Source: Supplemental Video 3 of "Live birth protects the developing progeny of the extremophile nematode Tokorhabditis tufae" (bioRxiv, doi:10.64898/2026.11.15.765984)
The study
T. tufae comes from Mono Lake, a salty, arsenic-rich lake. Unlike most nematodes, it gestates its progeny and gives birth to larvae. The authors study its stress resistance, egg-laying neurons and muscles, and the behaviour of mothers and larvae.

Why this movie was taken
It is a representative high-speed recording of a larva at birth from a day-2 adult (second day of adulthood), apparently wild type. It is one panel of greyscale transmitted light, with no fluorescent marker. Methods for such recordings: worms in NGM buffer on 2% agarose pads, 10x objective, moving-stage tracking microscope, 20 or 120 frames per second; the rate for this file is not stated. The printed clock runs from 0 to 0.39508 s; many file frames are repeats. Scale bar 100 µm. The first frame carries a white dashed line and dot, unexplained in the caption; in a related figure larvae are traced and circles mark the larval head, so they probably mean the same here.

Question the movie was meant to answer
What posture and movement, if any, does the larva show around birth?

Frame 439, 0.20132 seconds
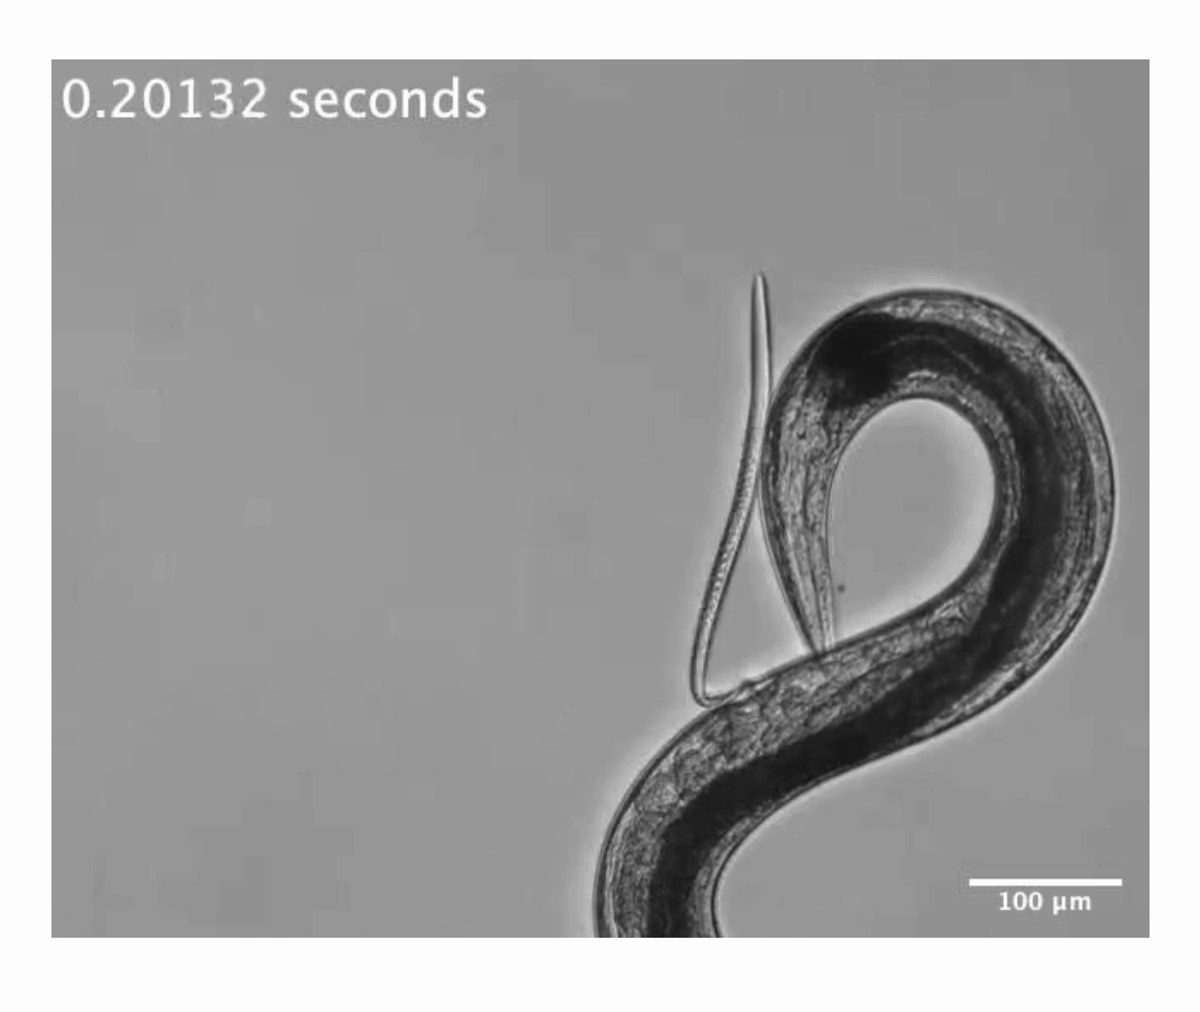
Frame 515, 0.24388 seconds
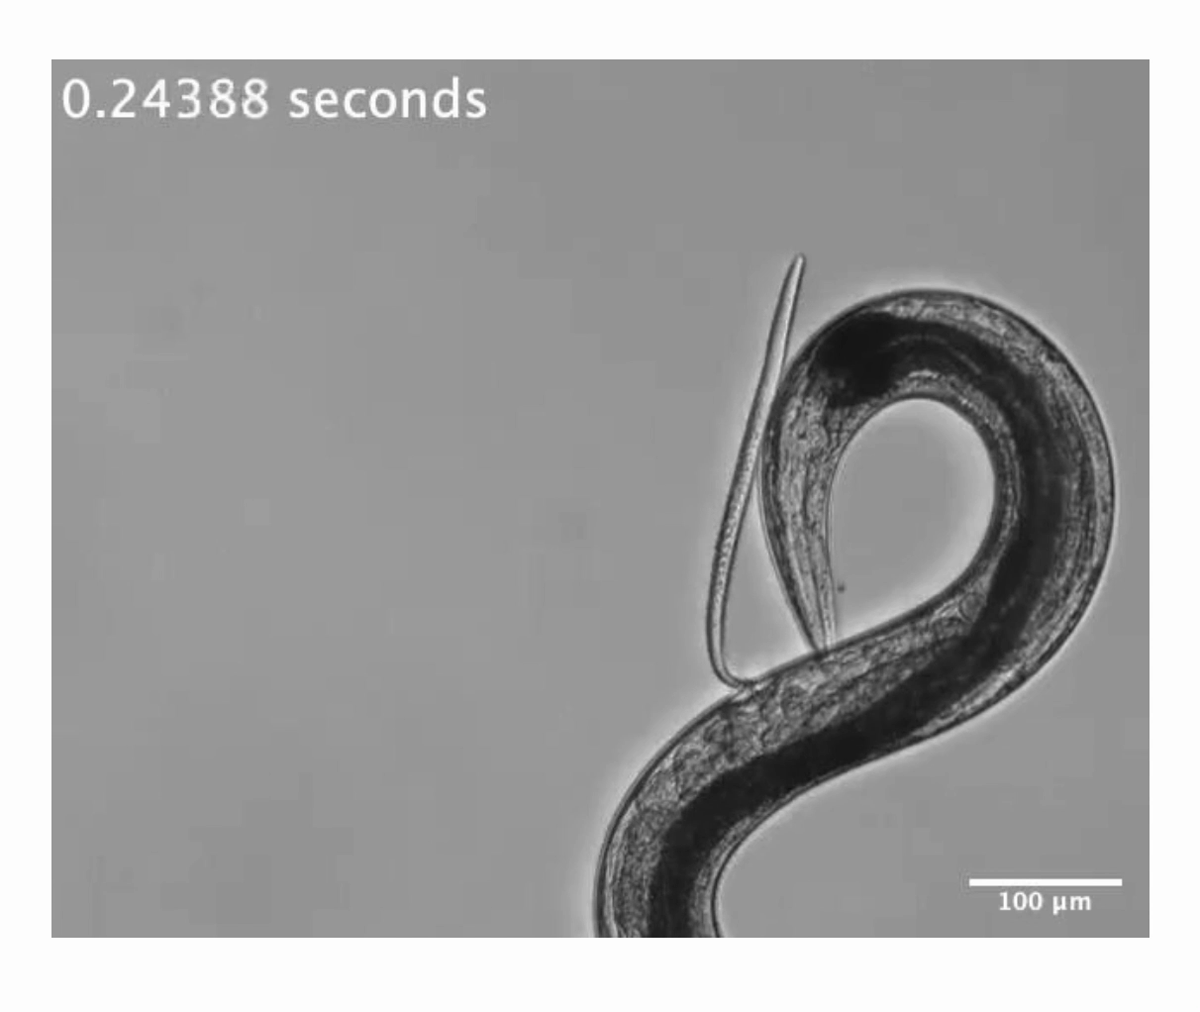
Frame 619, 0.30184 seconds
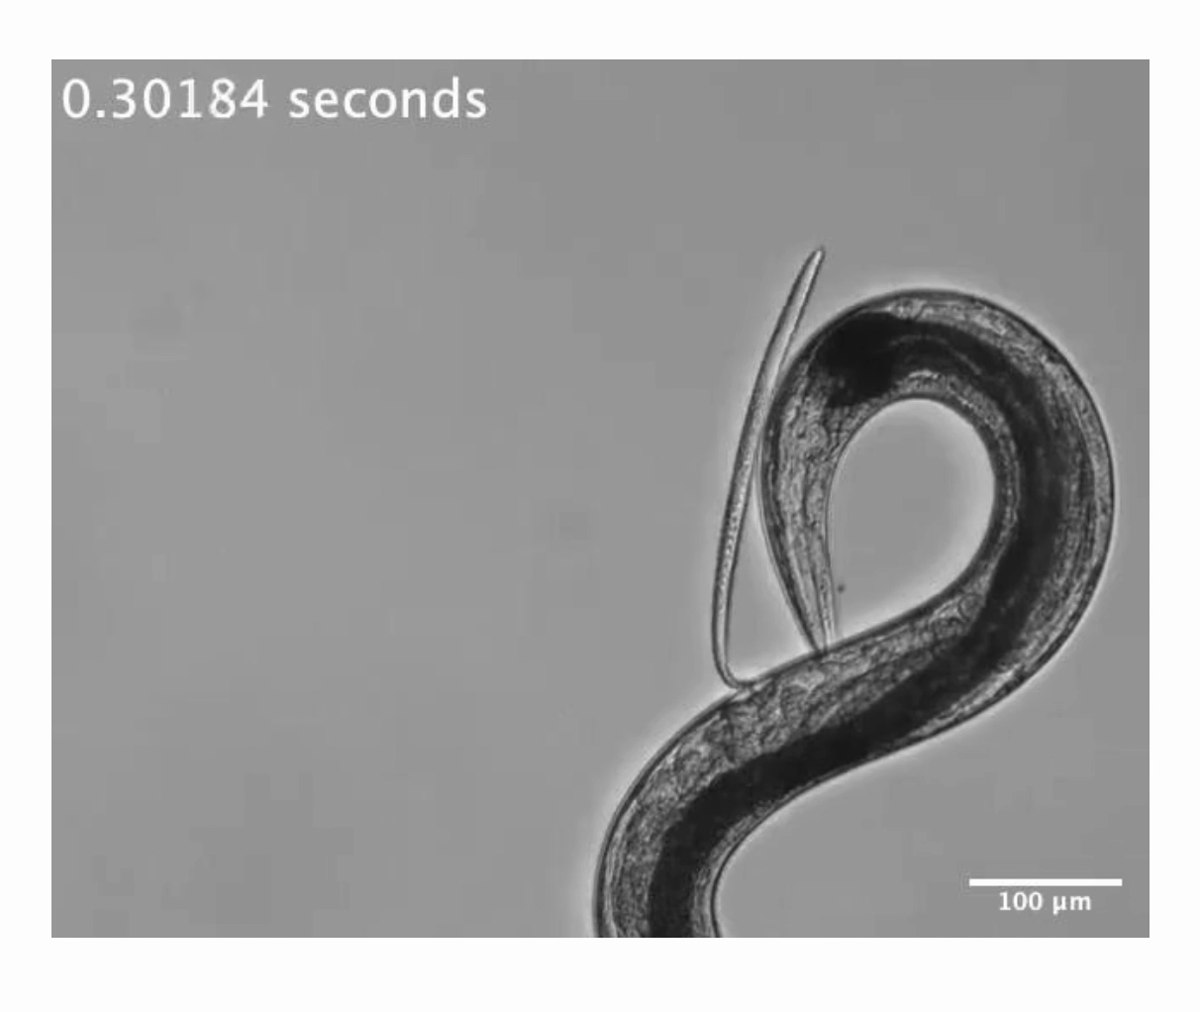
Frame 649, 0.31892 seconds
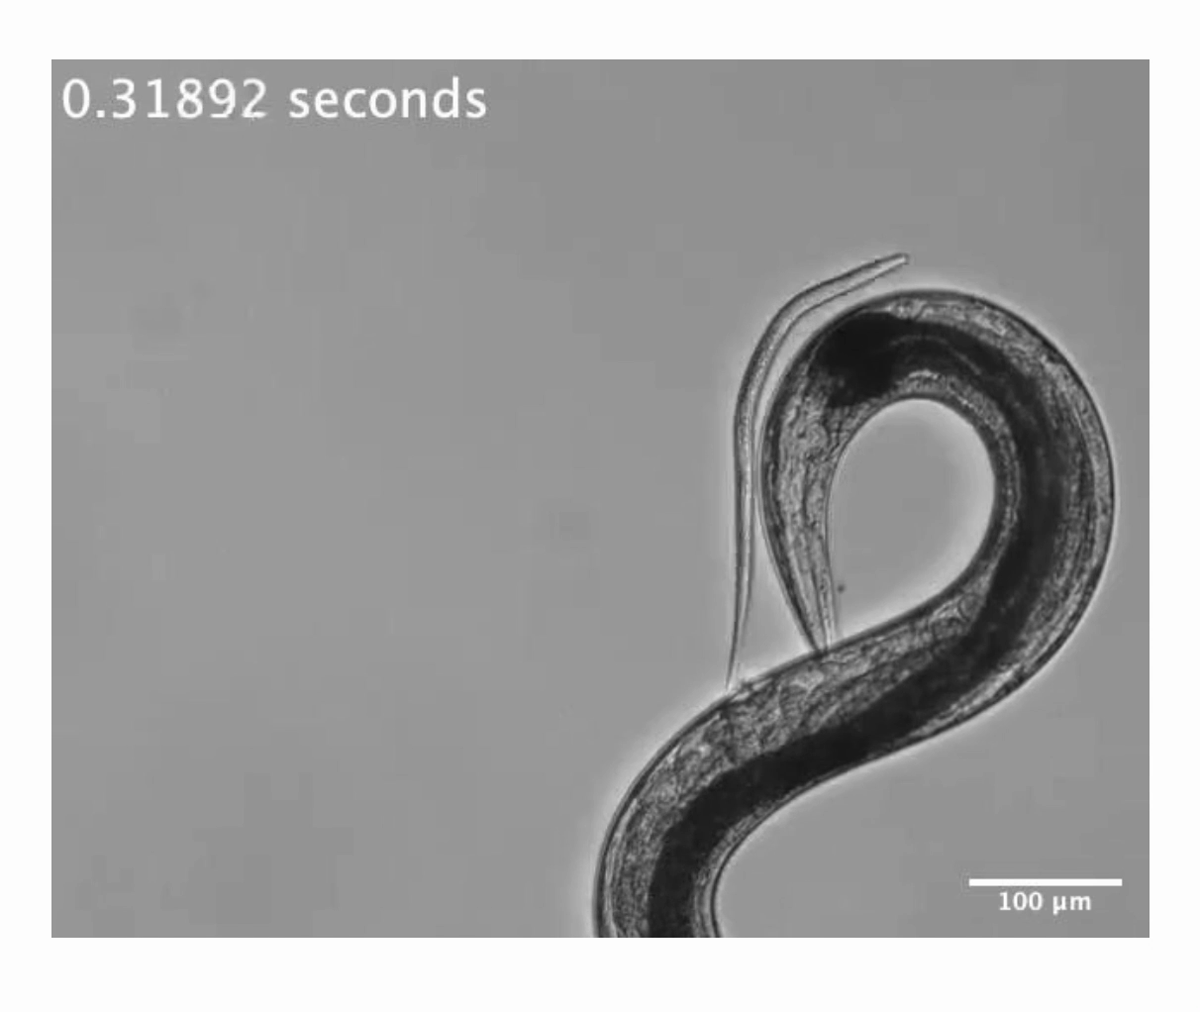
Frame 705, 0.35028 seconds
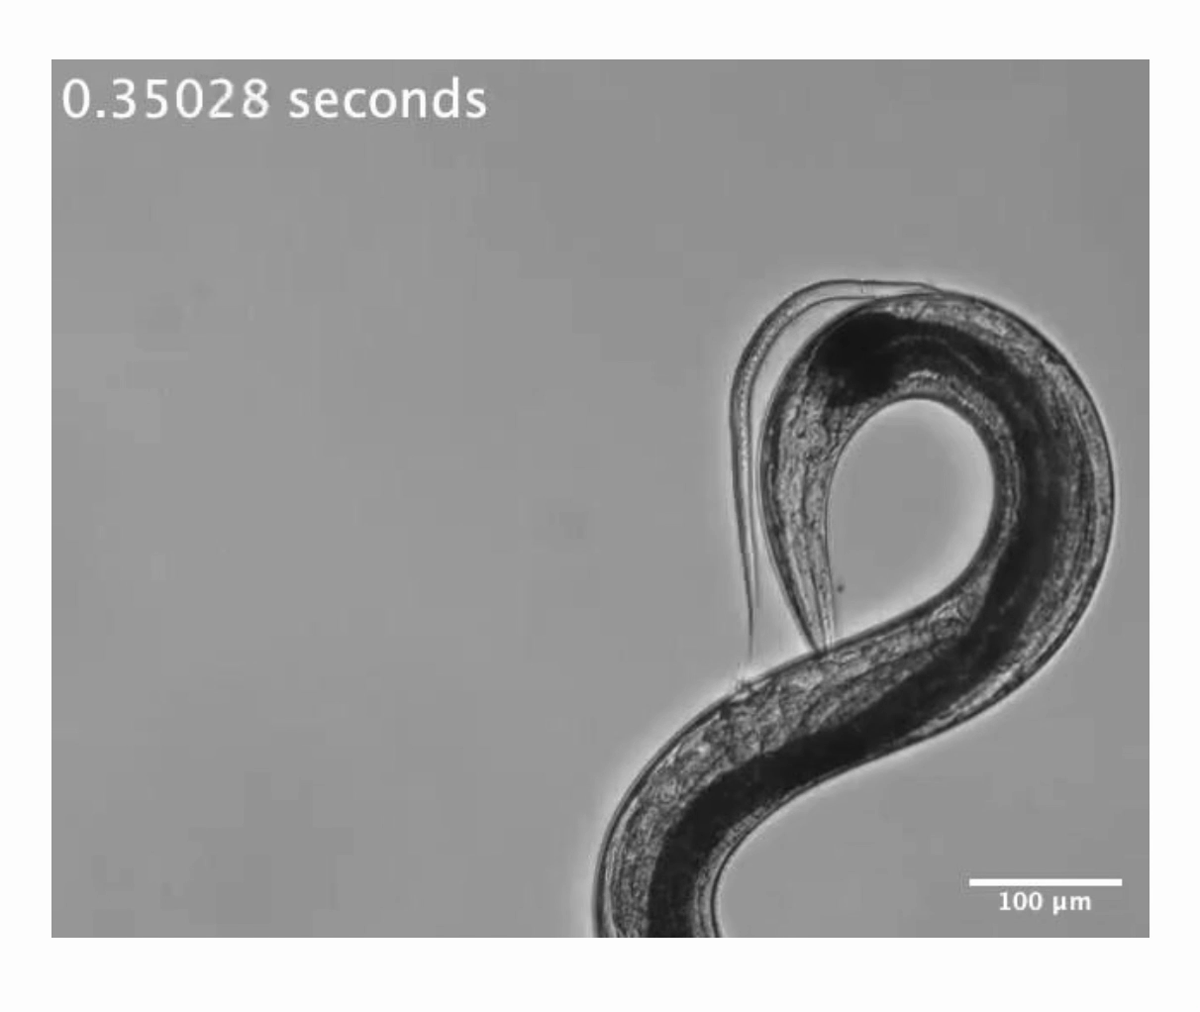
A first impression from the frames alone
The tail stays at the vulva for about 140 ms after ejection and comes free only as the larva bends. After the fast phase the larva stalls with a tail hook at the vulva from about 201 to 308 ms. During the strong bend the hook straightens, and the tip is clear between about 335 and 345 ms. Birth may therefore have two steps, a fast delivery of most of the body and then tail release by the larva. The vulval lips may close on the tail, the tail may stick to secretion or cuticle, or it may simply rest there.

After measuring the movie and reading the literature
One newborn worm's tail briefly lingered at the vulva
In one of five filmed births from living mothers of the live-bearing worm T. tufae, the larva's thin tail end stayed at the mother's vulva for about a tenth of a second and came clear as the larva bent; whether the tail was still inside, and what freed it, is untested.

The pause is real but was seen in 1 of 5 live-mother births, and its cause could not be tested: the paper's movies include no paralysed larvae, no close view of the vulva and no second 120 fps birth.

A Tokorhabditis tufae larva leaves its mother head first. Here most of the body is out by 0.199 s and progress then almost stops. The rear forms a hook ending at the vulva in every distinct image until 0.301 s, opens at 0.309 s, and is clear of the vulva by about 0.33 s. The mother shifts by half a pixel or less and the larva changes gradually, so drift and repeated frames do not explain it.

Was the tail still inside? Visible length is 305-317 µm during the pause and 351-358 µm when free. About 40-50 µm is hidden, or 28-43 µm if a streak past the vulva is tail. It reappears over three or four images as the head swings. That fits a tapering tail drawn from the vulva. Several measurements do not. Visible length falls 12 µm early in the pause. It then rises 10 µm before the strongest bend, so clearance is not tied only to the bend. The lip streak was equally dark before birth. Tracing error is about ±10 µm and a second method failed. Most telling, in the Unc birth a tail already free later looks hooked beside the vulva, so the hook alone does not show holding. I put a tail still inside at about 50% and a tail already out but hidden at about 40%.

The pause did not recur in the other four live-mother births: SV1, where the tail is free one image after the larva is half out; SV2, which goes from half-emerged to far from the vulva between distinct images; and SV5 wild type and Unc. Their coarser sampling could hide short pauses. In one SDS-killed mother the larva leaves slowly, tail last; this is compatible with self-release but does not exclude residual pressure. In the main movie the larva touches its coiled mother, a possible reason for the stall (inference).

The preprint reports vulval opening below 0.1 s, a sphincter-like ring and joint contributions of mother and larva, but no tail dwell in what I read; the Fig. 6 image and Suppl. Figs. 2-8 were not opened. PMC8363662 notes a sphincter at the vaginal-uterine junction.

Verdict: one real, brief tail dwell. Gripping, adhesion, larval release and two-step birth remain untested. Low interest.

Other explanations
1) Tail already out and lying on, or hidden against, the mother: about 40%. For: streak past the vulva in 515-605, early fall in visible length, and the Unc larva whose free tail later looks hooked at the vulva. Against: length is still about 30 µm short with the streak counted. 2) Adhesion by secretion or loose sheath: about 8%; no strand resolved; debris-like marks remain at the lip, not identified. 3) Active grip by the mother's sphincter: at most 10%, a sub-case of the tail being inside; lip movement separate from the tail was not resolved. 4) Repeated or spliced frames: rejected; about 13 distinct images span the dwell and change gradually.

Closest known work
Nearest opened: the source preprint, same birth, already arguing that mother and larva both contribute; left as new is only a roughly 100 ms tail dwell in 1 of 5 live-mother births. PMC8363662 (passages opened): describes T. tufae anatomy, including a vagina constricted by sphincter muscle at the vaginal-uterine junction; no birth kinematics in those passages. Not opened, seen in search only: PMC10325857 (T. tufae embryo growth), PMC10987095 (C. elegans egg retention and internal hatching), PMC5142809 (C. elegans egg-laying circuit). Five searches returned no report of tail retention at nematode birth; the search covers only titles and abstracts of open papers.

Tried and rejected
Difference images to find tail inside the uterus: swamped by texture changes in the mother and brood. Centre-line tracing: path jumped onto the mother, values discarded. SDS-birth timing in seconds: display update rate irregular, not converted. A regular two-step birth: not supported, 0 of 4 other live-mother births. Release only on bending: weakened, since visible length already rises 10 µm before the strong bend. Paralysed-larva and high-magnification tests: not possible with these movies.

